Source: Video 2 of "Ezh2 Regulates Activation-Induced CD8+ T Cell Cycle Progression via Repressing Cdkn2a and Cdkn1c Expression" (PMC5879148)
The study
The authors delete Ezh2, the enzyme that puts the H3K27me3 mark on histone H3, in mouse T cells and test what it does when naive CD8+ T cells are activated.

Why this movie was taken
It is one of three live-imaging movies (wild type and two knockouts) used to follow single cells over time. Naive CD8+ T cells were stimulated in culture with plate-coated anti-CD3 plus soluble anti-CD28, inside a small silicone insert. The genotype is unsure: the caption heading says Ezh2-c-KO (Cd4Cre, deleted during thymocyte development), its text says Ezh2-g-KO (GzmbCre, deleted only after activation, and not in every cell). Single panel: DIC (grey) overlaid with CellTrace Far Red (red), a dye loaded into the cells before stimulation. Frames 10 min apart; the printed clock is hh:mm after stimulation, 19:00 to 91:00. Scale bar 30 µm. Arrowheads were added by the authors: white follows one tracked cell, other colours mark events in its history.

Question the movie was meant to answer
Do stimulated Ezh2-knockout CD8+ T cells divide, and if so, when?

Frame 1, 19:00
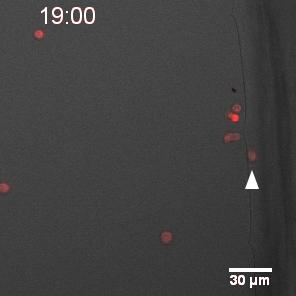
These are naive mouse CD8+ T cells leaving quiescence. Plate-bound anti-CD3 engages the T cell receptor complex and anti-CD28 supplies co-stimulation. Together they normally drive NFAT, NF-κB, AP-1, Myc and mTOR programmes, so that the cell grows into a blast over roughly a day, enters S phase and then divides every several hours. Ezh2, the catalytic subunit of PRC2, deposits H3K27me3 to keep selected genes silent. In other cell types these include the cell-cycle inhibitor locus Cdkn2a, so loss of Ezh2 could block division, delay it or kill the cells. Timing matters here: Cd4Cre would remove Ezh2 before stimulation, whereas GzmbCre would remove it only once activation is under way, and H3K27me3 would then fade with a lag. CellTrace Far Red binds cell proteins and is shared between daughters, roughly halving at each division.

At 19 h the cells are sparse and mostly 6–8 µm across, close to naive size, so blast growth is at most beginning. The tracked cell sits at the insert wall, near a small group containing an elongated profile that could be one polarised cell or two touching. One small cell holds much more dye, perhaps from uneven loading or compaction. A single frame cannot reveal any earlier division.

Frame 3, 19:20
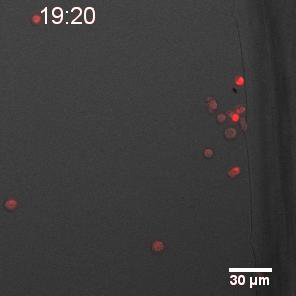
The T cells are crawling and regrouping, and nothing here requires a division. The three isolated cells each moved about 9–12 µm in 20 min in different directions while the insert wall stayed put, so passive drift is unlikely. Activated T cells elsewhere move by actin-driven crawling, although strong anti-CD3 contact tends to slow them.

The group beside the wall grew from about five visible cells to nine or so. The additions probably came from along the wall or from out of focus: some were blurred at the wall at 19:10, and two hold more dye than most neighbours, which does not fit daughters sharing a parent's dye. The count at 19:00 therefore missed cells.

The compact, dye-rich cell has not moved, so it may be stuck or dying. The tracked cell was still at the wall at 19:10; by 19:20 it may be the brighter oval cell just inside it, but that identity is uncertain. Most cells remain about 6–8 µm across, with no clear blast growth.

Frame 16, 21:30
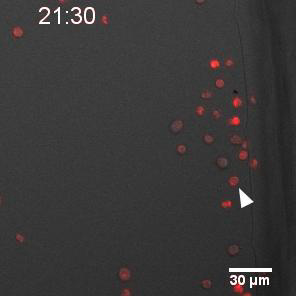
The T cells are still crawling and dispersing rather than visibly dividing. Visible cells rose from about a dozen to about 30 in 130 min, but newcomers appeared along the wall and at the field edges, and I see no clear division. Division alone would need more than one near-synchronous round. Recruitment from outside the field or focal plane is the better reading, although 10 min sampling could miss a cytokinesis inside the crowd.

The arrowhead supports the earlier tentative identification: the oval cell inside the wall at 19:20 is the tracked cell. It has shifted only a few micrometres, elongated and rounded again, and remains single at about 7 µm. That flexing suggests an active cortex under a weakly migratory state, perhaps held by anti-CD3 contact.

One dye-rich cell roamed while the compact one stayed put, so high dye alone does not mark dying cells. A few larger cells, 8–9 µm, are paler. Early blast growth could spread their dye, but uneven loading could look the same.

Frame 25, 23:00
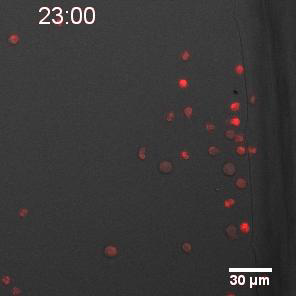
The T cells are still in pre-division activation: the larger ones appear to be growing into blasts while most keep crawling. The tracked cell remains single and within about 6 µm of its earlier position beside the wall, flexing as it broadens from roughly 7 to 8 µm. Two paler cells now measure about 9 µm. Growth through mTOR- and Myc-driven synthesis would explain this, although flattening could contribute, so the case for blast growth is stronger but not settled.

The visible count holds near 30, and I see no convincing division. One dye-rich cell entered from the field edge and travelled about 40 µm along the wall, which directly supports recruitment. Several small cells gathered by 21:40 and then separated, suggesting brief contacts. A small pinched cell at 23:00 had remained single until then, and is more likely an amoeboid migrator than a dividing blast. The stationary dye-rich cell stays put. An absence of division at 23 h is also expected of normal cells, so it says little about Ezh2.

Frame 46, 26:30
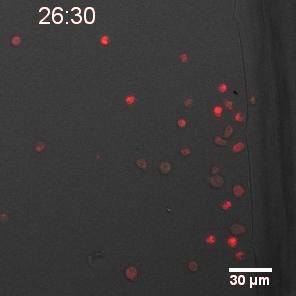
The T cells still show no convincing division at 26.5 h, and activation looks uneven. The large pale cells stay near 9–10 µm, two shifting only a few to about 12 µm net. Two small dye-rich cells instead ended about 60 and 75 µm from where they began, one turning repeatedly. Stronger TCR engagement probably holds blasts in place through a calcium-dependent stop signal while less engaged cells roam, but neither signalling nor contact is visible here.

The cell I take to be the tracked one remains single beside the wall, now nearly 9 µm, consistent with slow growth towards S phase. The visible count stays near 30. A small pale cell now lies against a large one, but that neighbour has not shrunk, so arrival is likelier than division.

Two dye-rich cells by the wall held still until roughly 25:00, then moved 15–18 µm. This weakens my earlier suggestion that a stationary, dye-rich cell might be dying. A normal first division could still come later, so Ezh2's effect remains unresolved.

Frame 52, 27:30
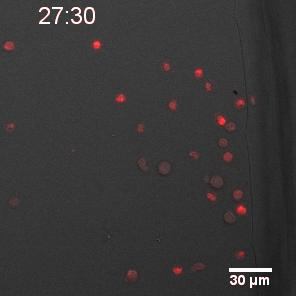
The T cells remain in a growth and scanning phase, with no convincing division by 27.5 h and the visible count still near 30. The arrowhead at 26:40 shows that the tracked cell is the single one beside the wall; it moved only about 2 µm and stayed near 8 µm, so any growth has been too small to see this hour.

The small pale cell against the large one kept changing sides, appearing above, below, to the right and then to the left, while its neighbour stayed 9–10 µm. That is crawling around a neighbour, supporting arrival over division. Such contacts can involve LFA-1–ICAM-1 adhesion in other T-cell cultures, but that is a guess here.

A small dye-rich cell near the tracked one looked two-lobed at 27:20, then single again, fitting reversible cortical constriction rather than cytokinesis. Two other dye-rich cells ended about 23 and 32 µm away while two large pale cells barely moved, reinforcing the earlier motility split. The first division remains ahead or outside view, so Ezh2's role is still open.

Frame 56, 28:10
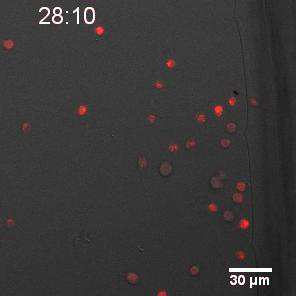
The T cells are still scanning and priming rather than dividing at 28:10. The visible count holds at about 29, with one dye-rich cell leaving across the field edge.

Two pairs could pass for new daughters, but both formed by approach. Two cells far from the wall started about 23 µm apart, met around 28:00, mostly because one covered roughly 16 µm in 10 min, then separated again. Beside the wall, a cell crawled about 24 µm to lie against a separate cell that hardly moved. These meetings look transient, probably chance contacts during crawling.

The motility split persists: one small dye-rich cell wandered about 40 µm along a turning path, while the large pale cells stayed near 9–10 µm and shifted only about 1 µm. The small pale cell kept circling its large neighbour. An elongated pale cell rounded up but remained small and single, so it more likely lost polarity than entered mitosis. Ezh2's effect on first division remains untested here.

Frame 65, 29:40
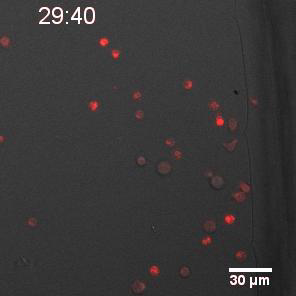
The T cells are still crawling and have not visibly divided by 29:40, and the visible count is unchanged at about 28. Two dye-rich cells now about 12 µm apart could pass for daughters, but they were roughly 26 µm apart at 29:20 and converged. A second, dimmer pair also met by approach around 29:10, then drifted from about 10 to 13 µm apart.

Several pale cells stretched and rounded up again within tens of minutes while staying single. One near the wall lengthened from 28:20, was round by 29:10, and ended about 15 µm away at roughly 9 µm across. This modifies the earlier motility split: two large pale cells still shifted only about 1 µm, but others migrate. Their reversible elongation probably reflects actomyosin-driven polarisation, and rounding afterward need not mean mitosis. The small pale cell continues changing sides around its large neighbour.

A first division after 30 h would still be within normal variation, so Ezh2's effect remains open.

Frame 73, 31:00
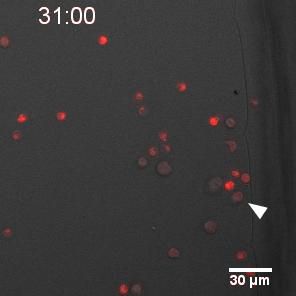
The T cells are still at the pre-division stage at 31:00. The visible count is unchanged at about 29, and nearly every cell can be matched to one present at 29:40. The arrowhead confirms the tracked cell beside the wall: single, about 8 µm across, and shifted only 1–2 µm.

The crowd forming around it assembled by crawling. One dye-rich cell travelled about 23 µm into the gap beside it. Another small cell appeared nearby at 30:30, while its neighbours kept their size, so it is not a daughter. It may be the pale cell that had circled the large one, which vanished from there at that time; if so, defocus had exaggerated its paleness.

Contacts remain brief. The two dye-rich cells that converged earlier touched at 29:50 and parted; one then met a third cell at 30:30, and they were about 28 µm apart by 31:00. Such brief contacts suggest weak adhesion. Large pale cells still barely move. The absence of division cannot yet separate a delay from normal variation.

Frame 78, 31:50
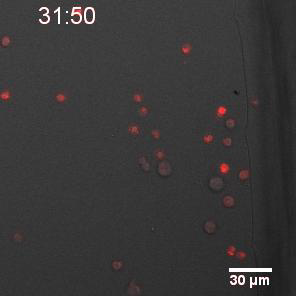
The T cells remain polarised and motile without dividing, and the blasts turn out to be less inert than I thought. The large pale cell beside the tracked one stretched to about 19 µm at 31:10, rounded by 31:20, drew out a tail at 31:30, and was again a single cell of about 10 µm at almost its original spot. This corrects my reading that such cells barely move: at least this one is anchored but actively remodelling its shape, probably through actomyosin contraction against adhesion to the anti-CD3 surface.

The crowd around the tracked cell broke up as one dye-rich member crawled about 31 µm away, supporting transient contact. The tracked cell itself shifted about 7 µm and stays single near 8 µm. Two touching dye-rich cells near the wall were already separate at 31:00. A small pale cell looks two-lobed at 31:50, but it elongated and rounded earlier, so reversible constriction is likelier than cytokinesis. The visible count fell from 29 to 27 through edge exits. Ezh2's effect remains unresolved.

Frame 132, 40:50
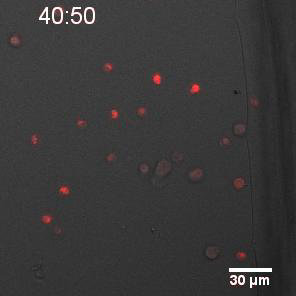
The T cells now show enlarged blasts and probable death, but still no visible division by 40:50. The remaining large pale blast has gone from about 10 to roughly 11–12 µm, and the pale cell by the wall from about 6 to nearly 9 µm, strengthening the case for activation-driven growth.

The tracked cell left its place beside the wall and crawled inward, measuring about 9 µm at the 37:50 arrowhead. It looks stretched and almost two-lobed near 39:20, then is probably the single cell of about 9–10 µm at 40:50, so this was reshaping rather than cytokinesis.

The other large blast apparently travelled about 34 µm by 36:20, correcting my view that it was anchored. Small vesicles surrounded it, and by 37:50 only granular remnants lay nearby, fitting apoptosis, though its identity is uncertain. Visible cells fell to about 21, through exits and perhaps death. A first division after 40 h would be late for strong stimulation, but without wild type this cannot be attributed to Ezh2.

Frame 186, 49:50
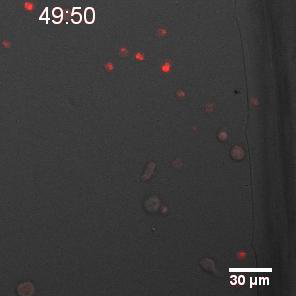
The T cells remain undivided as far as I can see, now close to 50 h, while activation continues as growth and shape change in only a minority. The arrowhead at 48:20 shows that the tracked cell has returned to the wall. It probably crawled there from its 40:50 position by about 44:00, and it is now round, single and about 10 µm across, consistent with slow growth.

A pale cell at the wall looked two-lobed at 42:20 but single again by 43:50, which fits reshaping. The central blast became ragged at 45:20. Two pale cells were there before and two remain, one large and one stretched, so migration is likelier than division, though their identities are uncertain. The small cell beside the large one at 48:20 carried far more dye, so it is not its daughter.

A 12 µm blast entered from the field edge, yet about 19 cells remain visible, against 21. Many still hold abundant dye. Stimulated wild-type cells have usually divided by now in other work, so delay or arrest looks plausible, but weak stimulation could also explain it.

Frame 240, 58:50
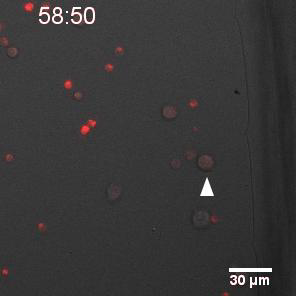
The T cells have now passed 58 h without a visible division, while the blasts keep growing and become more motile. The tracked cell held at the wall until at least 52:50, stretched at 54:20, rounded, stretched again at 57:20, and now lies about 23 µm inward as one round cell of about 11 µm. Actomyosin-driven crawling explains this better than cytokinesis, because each stretch resolved into a single cell. Another pale cell that looked two-lobed at 54:20 was single afterwards, and the large central blast, about 12 µm, probably crawled 35 µm. The small cell now beside it holds far more dye, so it is not a daughter.

Two dye-rich cells, 20 µm apart at 49:50, met by 51:20 and appear still paired. Contacts here are therefore not always brief, although adhesion is a guess.

About 23 cells are visible, against 19, with newcomers near the field edge. Growth without division suggests a delayed or blocked cell cycle, but DNA replication and Ezh2's role remain unseen.

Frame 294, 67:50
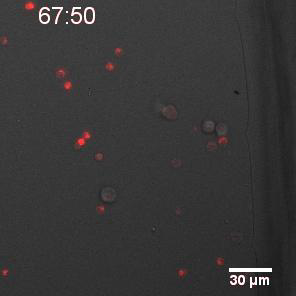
The tracked T cell has completed its first visible division, roughly 64 h after stimulation. It crawled along the wall side as a single blast of about 11 µm, repeatedly drawing out and retracting a tail between 61:20 and 63:30, then rounded up to about 13 µm at 64:00–64:10, when the authors mark it for its first division. Ten minutes later two touching pale cells of about 8–9 µm occupy the same spot. Rounding followed by two smaller cells in place is mitosis and cytokinesis, and the size drop roughly fits one volume shared by two. The authors mark both cells at 67:30, and the pair is still side by side at 67:50. The furrow itself fell between frames. The parent was already dye-poor before it divided, so paleness alone does not identify daughters here.

The other two central blasts stay undivided at 11–12 µm. The largest most likely died: it crawled about 20 µm, shed small vesicles from 59:30, then faded by 61:50 into a stationary remnant, fitting apoptosis. Small dye-rich cells show no division.

Growth therefore led to late division, not permanent arrest, at least here. Ezh2 loss might delay cycling, but weak stimulation or incomplete deletion could also explain this.

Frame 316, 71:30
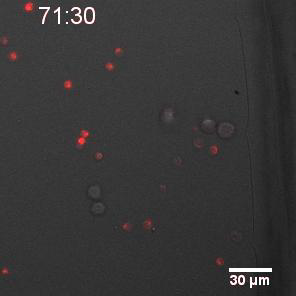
A second T-cell blast has now divided, shortly before 70 h. The lower central blast drew out a tail at 69:00–69:10, rounded by 69:20 and held as one cell of about 12 µm until 69:40; at 69:50 two touching, dye-poor cells of about 8–9 µm lay in its place. Two such cells roughly conserve the parent's volume, and no candidate newcomer is nearby in the preceding frames, so this is mitotic rounding followed by cytokinesis, the furrow again falling between frames. The daughters crawled on together, reaching about 11 µm away by 70:20 and still adjacent at 71:30.

The tracked cell's daughters stayed side by side and undivided throughout. One stretched at 71:10 and was round again at 71:20; at 71:30 it measures about 11 µm, probably flattened rather than newly grown, while the upper blast looks smaller as it recovers from stretching at 71:10–71:20.

The two dye-rich cells below converged from about 37 µm apart, so they are not daughters. Late division thus seems confined to the blasts, fitting a prolonged route to first mitosis, but without wild type the role of Ezh2 stays open.

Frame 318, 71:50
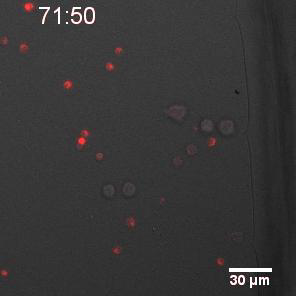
The tracked T cell's two daughters remain beside the wall, marked again by the authors at 71:40, and both are undivided about 7 h after their birth, at roughly 9 and 10 µm. That difference could reflect unequal division or growth, but flattening or focus could also explain it. The upper blast, which looked small at 71:30, is again about 11 µm; it has polarised, drawing out a tail by 71:50. Similar stretching has usually resolved into one cell, so this is not yet mitosis.

The second daughter pair crawled about 17 µm together, staying 12–15 µm apart, whereas the two dye-rich cells below separated to about 22 µm. Small dye-rich cells show no division, so proliferation remains confined to blasts and Ezh2's contribution remains open.

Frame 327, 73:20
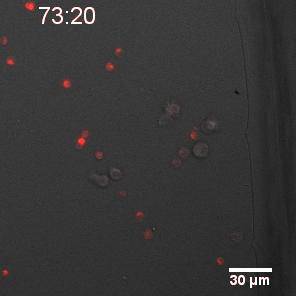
The recently divided T cells are in interphase and highly motile, with no second division by 73:20. The younger sisters, about 3.5 h old, drifted from 14 to roughly 33 µm apart by 72:20, then crawled back to about 12 µm by 73:00. This corrects my impression of a pair travelling together: they can separate and re-meet. Chance or mutual adhesion could explain the return. One looked two-lobed at 72:50 but was single with a tail by 73:00, fitting actomyosin-driven polarisation rather than cytokinesis.

Of the tracked cell's daughters, one crawled about 24 µm net, around its slower sister. It now measures about 11 µm, so it may be regrowing, though flattening could contribute. Neither has divided about 9 h after birth.

The upper blast is probably starting to die. It stretched and rounded until about 72:30, but from 72:50 its outline roughened into small knobs, and at 73:20 a dim lobe lies beside its smaller-looking body. Knobbly protrusions that no longer smooth out fit membrane blebbing, as in early apoptosis, better than a migrating tail or division, although no death marker is present. Dye-rich cells remain small and show no division, so Ezh2's effect stays unresolved.

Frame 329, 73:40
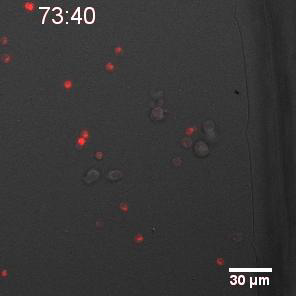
The tracked T cell's smaller daughter, confirmed by the authors' marks on both sisters at 73:30, is changing shape sharply about 9.5 h after birth. It was round and about 8–9 µm then, but by 73:40 it is two-lobed and roughly 14 µm long. This could be the start of cytokinesis, but earlier two-lobed profiles here resolved into one cell and its dimmer lobe may be a tail, so I call it polarisation until two separate cells persist. Its larger sister stays round and undivided at 10–11 µm.

The upper blast is still blebbing. Its body shifted about 11 µm, and the dim lobes moved from one side to the opposite side with a ragged outline throughout. Protrusions thrown out in changing directions from a shrinking body fit the contractile blebbing of early apoptosis; a tail being redirected as polarity turns is possible but explains the ragged outline less well.

The younger sisters parted again, from about 10 to 16 µm, as one retracted its tail and crawled away. Small dye-rich cells still roam without visible division, so Ezh2's effect stays unresolved.

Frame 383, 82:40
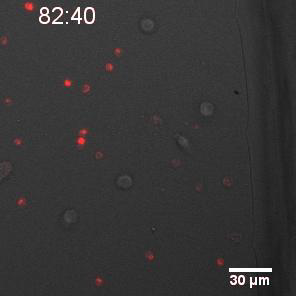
The tracked family has now divided again, while another blast has died. Both daughters enlarged between 75 and 80 h, and one rounded to about 12–13 µm at 80:20–80:30, where the authors place a second-division mark. It was pinched at 80:40, and by 80:50 two touching pale cells of about 9–10 µm lay there, about 16.5 h after its birth. That interval is slow but not exceptional: CD8+ cells stimulated the same way elsewhere averaged about 13–14 h between divisions, varying by 4–5 h [PMC4346633]. One new cell crawled off, apparently came back by 81:50 and left again, and is probably the pale cell far from the wall at 82:40. Its sister stretches near the wall, and the tracked cell's other daughter, marked at 81:50, is still undivided.

The upper blast broke into a cluster of granules between about 73:50 and 75:10, and the remnant stayed in place and faded, fitting apoptosis. The tracked cell's two-lobed daughter was single again by 74:00, so that was polarisation.

The younger sisters crawled about 46 µm apart and, now about 10 µm, remain undivided after roughly 13 h. Small dye-rich cells show no division. Slow cycling plus death could limit expansion, but Ezh2's contribution still needs wild type.

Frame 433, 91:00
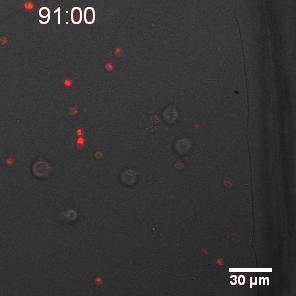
The tracked T cell's second daughter has now divided too. It rounded to about 13 µm at 83:10–83:20, was elongated and pinched at 83:30 under the authors' second-division mark, and was two cells by 83:40, each about 10 µm at 83:50. That is about 19 h after its birth and roughly 3 h after its sister divided. Three family members, this pair and one cousin, lay together until about 86:00; one then probably crawled some 40 µm and left the field, and the two that remain are about 10–11 µm.

The younger family behaves differently: both sisters stretched and rounded repeatedly, but each remains single about 21 h after birth. CD8+ cells stimulated the same way elsewhere averaged about 13–14 h between divisions, though some late-generation cells took more than 24 h [PMC4346633], so these sisters have probably slowed or left the cycle.

A blast of about 13 µm that entered from the field edge has stayed undivided and retains dye, fitting growth without division. Most small dye-rich cells have not moved for 8 h and may be dead or arrested, though a few still roam. Division here is therefore late and limited to a few blasts. Slow cycling, death or Ezh2 loss could each limit expansion; the wild-type movie must separate them.

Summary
CD8+ T cells read anti-CD3 and anti-CD28 as signals to leave quiescence, grow into blasts, replicate DNA and divide. Here that response was slow and uneven. From 19:00 to about 31:50 most cells were small and crawled, meeting and parting; the early rise in number was recruitment. A few pale cells enlarged, reaching 11–12 µm by 40:50, while many dye-rich cells stayed small.

The tracked cell grew from about 7 to 11 µm, rounded to about 13 µm at 64:00–64:10 and was two cells at 64:20. A second blast rounded at 69:20–69:40 and was two cells at 69:50. The tracked cell's daughters both divided again, one by 80:50 and the other by 83:40; the second pair of sisters stayed single to 91:00. Other blasts blebbed and probably died, near 36–37, 59–61 and 73–75 h. The pattern fits limited recruitment into growth, late division and death, probably reflecting different signal strength or survival between cells. Signalling, replication and H3K27me3 were not visible.

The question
Yes, some cells in this culture divide, but late: first divisions near 64 and 70 h, second divisions in the tracked family near 81 and 84 h, about 16.5 and 19 h after the daughters' birth. The authors' marks at 64:10, 80:30 and 83:30 agree. I saw no earlier division, though events before 19:00 or outside the field could be missed.

The tracked cell of the wild-type movie divided at about 26:30 and its daughters at about 36:40 and 37:00, so the tracked cell here divided about 38 h later and its family cycled more slowly. In the study's other knockout movie the tracked cell divided near 30:40 and its daughters near 40:40 and 41:40. One chosen cell per movie cannot give a rate. The field here was also sparse and the genotype is uncertain, and under GzmbCre dividing cells might have escaped deletion. Ezh2 loss therefore remains a plausible, unproven cause of the lateness.

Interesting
1. The tracked cell lost about four-fifths of its displayed dye signal between 21 h and 64 h without dividing, while immobile dye-rich cells held theirs over long stretches. Bleaching is therefore unlikely to be the main cause. Protein turnover in a growing cell, or spreading of dim signal below the display threshold, could explain it. I am sure of the fall, not its cause. Dye and volume measured per cell, with EdU present from stimulation, would test whether dilution overcounts divisions.

2. Dye-rich cells roamed early, yet seven of the ten clearest at 91:00 sit where a dye-rich cell sat at 71:30. They may have died or become arrested without activating. I am fairly sure of the immobility, not the cause. Annexin V, a viability dye, CD69 and Nur77-GFP would separate these.

3. Sisters shared a fate: the tracked cell's daughters divided within 3 h of each other, whereas the younger pair separated, re-met and stayed single for about 21 h. Sibling CD8+ cells elsewhere also have strongly correlated cycle times [PMC4346633]. Inherited cell-cycle machinery or a shared neighbourhood could explain this; with two families it may be chance. FUCCI and single-cell Ezh2 genotyping across many families would test it.

